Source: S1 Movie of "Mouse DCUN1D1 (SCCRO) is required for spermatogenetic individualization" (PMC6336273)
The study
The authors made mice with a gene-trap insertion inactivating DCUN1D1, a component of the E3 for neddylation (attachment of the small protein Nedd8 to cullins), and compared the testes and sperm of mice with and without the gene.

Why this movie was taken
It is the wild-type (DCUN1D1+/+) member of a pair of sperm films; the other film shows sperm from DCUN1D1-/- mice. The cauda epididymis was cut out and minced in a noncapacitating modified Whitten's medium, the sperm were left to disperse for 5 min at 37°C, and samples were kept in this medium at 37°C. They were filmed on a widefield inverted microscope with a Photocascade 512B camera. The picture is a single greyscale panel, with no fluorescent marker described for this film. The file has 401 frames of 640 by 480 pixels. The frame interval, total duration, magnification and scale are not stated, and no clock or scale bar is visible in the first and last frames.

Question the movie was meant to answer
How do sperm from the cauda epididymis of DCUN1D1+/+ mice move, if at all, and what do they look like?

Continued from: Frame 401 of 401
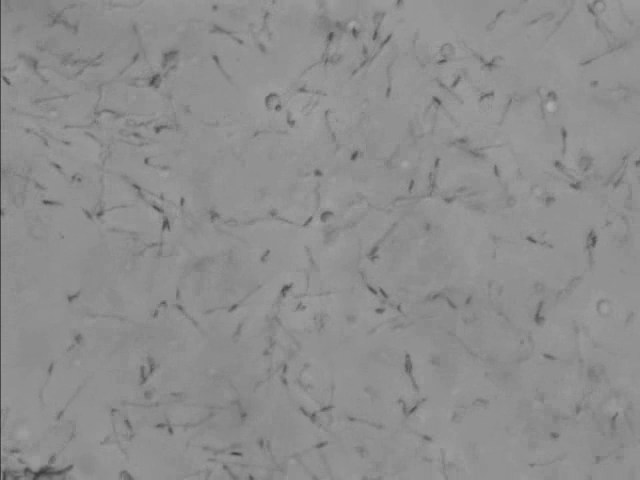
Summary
Mature wild-type sperm, released from storage in the cauda epididymis, swim with a flagellum in which ATP-fuelled dynein is known to slide microtubules into bends. The frame interval is unknown, so times are frame numbers. At frame 1 the cells were largely dispersed, with one tangle left, whose upper clump had nearly gone by frame 71. By frame 44 many had changed place or heading in divergent directions while their tails reshaped, which indicates self-propulsion. From frame 71 the population split into travelling cells and cells held in place, and this lasted to frame 401. The share of dark spots (heads, tail nodes and debris) still in place after 40 frames stayed at 21-24% throughout, so there was no measurable loss of motility.

Some held cells pivoted or were drawn out against an anchor (frames 140, 280 and 321), so adhesion or entanglement probably halted them; several apparent bends came from other sperm crossing them (frames 120 and 163). Round bodies crept together at times (frame 163) but in opposite directions at others (frames 94, 345 and 361), fitting currents that differ with depth plus stirring by sperm. One ring with a bead and a noded strand travelled from about frames 164 to 280, stalled among other sperm, and left again by frame 401.

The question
Wild-type cauda sperm are clearly motile: heads and flagella are replaced from frame 44 through frame 401, faster and in more directions than most round bodies drift. A minority stay in place, some pivoting or bending, others possibly weak or dead. Many in-focus cells have a compact dark head and one long, thin tail, often with a dark node behind the head that is probably a retained droplet (frames 1 and 401), and many bends are beat phases rather than fixed deformities. The movie does not give speed in real units, beat frequency, percentage motile or hyperactivation state, and head shape and midpiece are poorly resolved. In the paired knockout film, about 60% of dark spots are still in place after 40 frames against 21-24% here. That film looks more magnified and holds many more non-sperm bodies, so the contrast is large but not a motility score.

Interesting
1. Held sperm are not all inert, but their movement is hard to read. One tipped slowly from upright to level about its dark end (frames 253 to 331), more like pivoting at a tether than beating; another's flagellum bowed and straightened (frames 375 to 381). Mouse sperm are known to tether reversibly to surfaces and to each other, and to rotate about the attachment (PMC4354980). Scoring only displacement could therefore undercount working axonemes. Confidence is low to moderate, because crossing cells mimic bending. High-speed imaging on non-stick glass, with a viability dye, would test this.

2. A ring with a rim bead, usually trailing a strand with its own node, moved three to five pixels (a third to half a head length) per frame at first, against about one pixel or less for drifting bodies. It alternated between ring, hook and narrow profiles. A sperm looped around a retained cytoplasmic droplet now fits better than a round body pushed by a sperm, because bead and strand repeatedly reappear with it; the piece that separated near frame 396 probably belonged to a neighbour. Confidence is moderate. Membrane and DNA dyes with high-magnification tracking would distinguish them.

3. Round bodies moved unevenly, sometimes shifting as sperm touched them. The dark body near the top was displaced by the ring (frame 250) and, with sperm against it, moved to the centre by frame 333. Swimmers may thus stir their surroundings. Confidence is moderate for contact, low for wakes, since currents also occur. Tracer beads at known depths, with motile and immobilised sperm, would separate the causes.

